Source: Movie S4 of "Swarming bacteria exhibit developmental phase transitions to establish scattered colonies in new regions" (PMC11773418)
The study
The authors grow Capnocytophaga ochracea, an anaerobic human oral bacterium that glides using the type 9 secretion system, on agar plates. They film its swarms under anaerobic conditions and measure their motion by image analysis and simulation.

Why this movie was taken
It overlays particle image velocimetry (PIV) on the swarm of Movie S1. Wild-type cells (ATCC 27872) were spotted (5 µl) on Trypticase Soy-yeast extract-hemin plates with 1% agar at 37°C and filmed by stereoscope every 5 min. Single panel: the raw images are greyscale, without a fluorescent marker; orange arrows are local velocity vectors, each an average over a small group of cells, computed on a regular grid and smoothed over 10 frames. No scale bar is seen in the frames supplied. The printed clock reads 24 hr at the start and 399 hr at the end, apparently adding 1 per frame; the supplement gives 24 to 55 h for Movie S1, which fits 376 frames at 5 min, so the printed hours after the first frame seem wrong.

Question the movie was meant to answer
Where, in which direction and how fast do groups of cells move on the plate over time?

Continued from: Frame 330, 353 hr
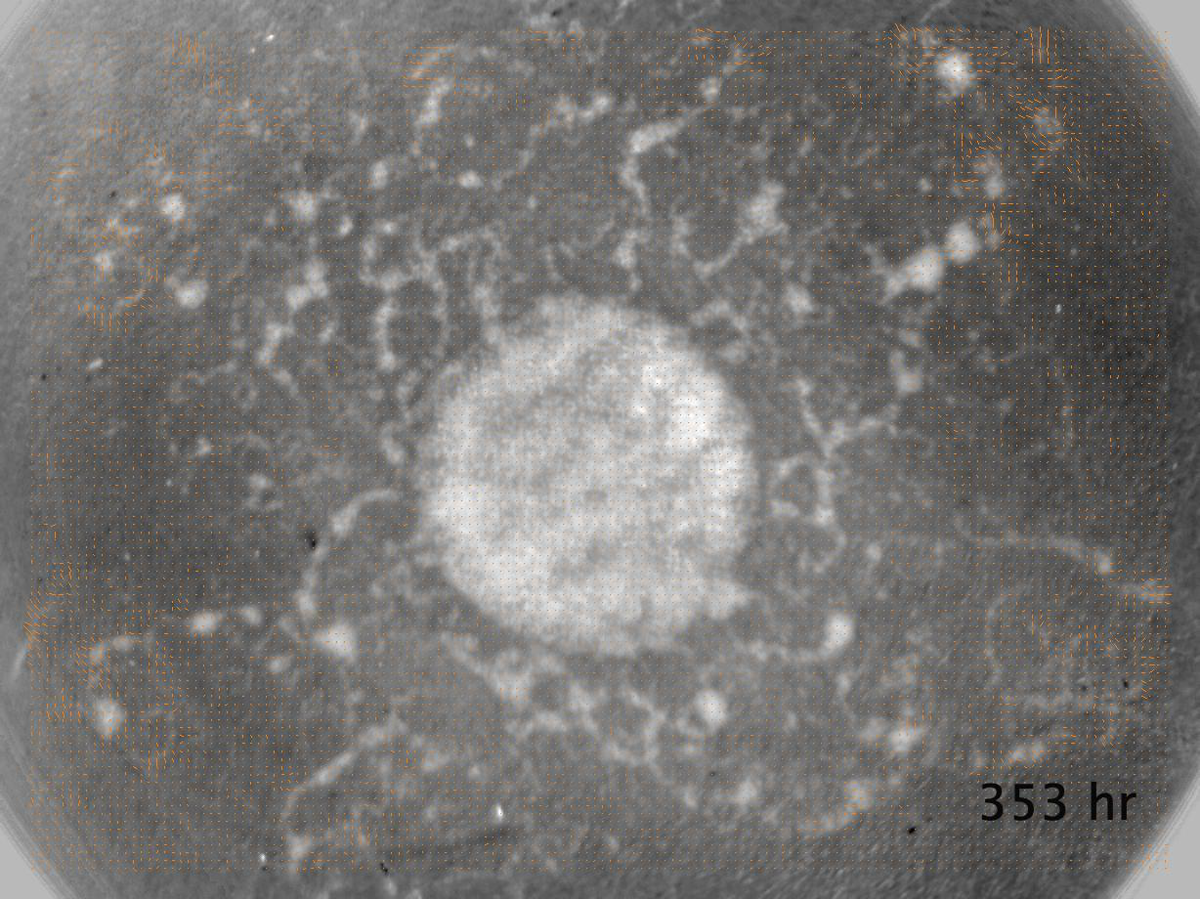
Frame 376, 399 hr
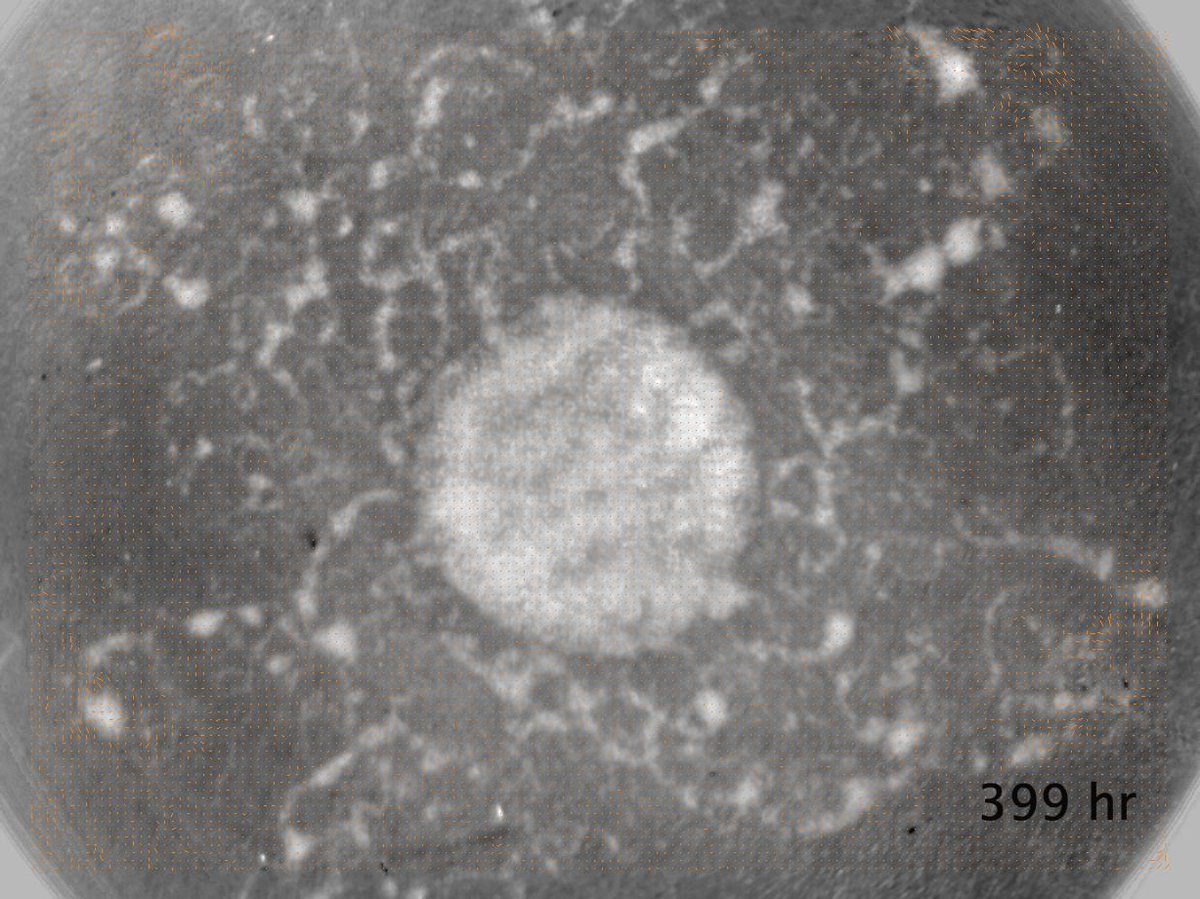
Collective gliding is dying down into local capture, as the last mobile groups condense into stationary clusters within about 4 h (46 frames). On the flank above the curled arm, the ring that had been widening breaks into several small beads around its former rim while its vectors fade, so spreading groups too end as clusters. The knot of the curled arm swells, and on the opposite side of the colony the streak at the end of a long thin arm rounds into a knot.

Motion has not ended. Vectors persist in a diffuse patch beside that long arm and near the grid edge beyond the strongest arm, where one bright cluster draws out into a short tail. Some clusters can therefore still change shape, or shed or recruit cells.

The dense colony stays put, so over this movie (about 31 h) gliding groups carried cells outward far more than colony expansion did. The lacework keeps its shape, but the field between its lines still brightens, now most in the outer field, where few vectors remain. Cells left on the agar are therefore probably still growing after they stop gliding. What halts them, whether crowding, drying or nutrient loss, remains unresolved.

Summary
*Capnocytophaga ochracea* spreads here by gliding groups and a faint thin layer outside its colony more than by widening the colony itself. In related bacteria, the type 9 secretion motor drives surface adhesins that pull each rod forward; contact and a shared moist film probably hold rods together as groups. Times below count 5 min per frame, which agrees with the clock printed on the matching raw movie.

At 24 h the dense colony's margin shows radial motion, with patches of movement just outside. By about 28 h (clock 71) many of these patches are small rings that widen. By about 32 h (clock 118) the colony has widened by roughly a tenth; some rings have stopped as loops, others have opened into arcs moving broadside, and the faint layer reaches well beyond the margin. By about 40 h (clock 212) curved arms, mostly sweeping clockwise, carry motion far outward while the lines behind them stall into lacework. By about 48 h (clock 306) fronts break up and cells gather into knots, leaving a few active peripheral fronts. By about 55 h (clock 399) collective motion is weak, and the field between the lines has brightened around a colony that stopped widening near 40 h. The cause of arrest is unresolved: crowding, drying or nutrient loss are all possible.

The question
The movie answers this partly. Where is clear: motion starts at the margin and just outside (clock 24), concentrates in rings and discrete fronts (71 to 118), shifts to the outer arms (212) and fades (306 to 399). Direction is mostly clear: margin motion is radial and outward, rings widen in all directions, and later fronts move broadside, outward and usually clockwise. On a uniform line, PIV sees only motion across it, so cells gliding along fronts would be missed.

Speed is only relative. Typical fronts move broadside at about 2% of a colony diameter per hour, roughly three times the colony margin's early speed. The strongest front shifted by a quarter of a diameter in 4 h around clock 71 to 118, mainly by growing at its tip. Without a scale, absolute speed cannot be read. Smoothing, uniform texture and the grid edge can hide motion, so short vectors do not prove cells are still.

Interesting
1. The large arms sweep clockwise as filmed (clock 118 to 306). This could be a chiral gliding bias amplified by contact; related gliders form counterclockwise vortices (PMC9127263), so image orientation and the difference between front and cell motion matter. Confidence in the sweep is high, in its cause low. Test by scoring many swarms with known orientation, tracking single cells, and examining gliding mutants.

2. Groups open as rings, early near the colony (clock 24 to 118) and late near the periphery (259 to 353), and some later rings carry a knot on the rim. Knots also form one after another outward along the strongest arm (212 to 353). A second filmed swarm shows similar rings and knots. Cells may circulate, spread and then be trapped where paths meet. I am fairly sure of the order, but not the mechanism. Test with sparse fluorescent cells under anaerobic conditions (using an oxygen-independent label), and by blocking division or gliding after rings or knots begin.

3. The field behind the fronts brightens and gains small points, first beside the colony and later farther out (165 to 399), where PIV shows little motion. Cells left behind may be founding microcolonies. Confidence is moderate: far agar does not brighten equally until late, but scattered light is only a proxy for cells. Test by labelling growth and replating sampled spots.

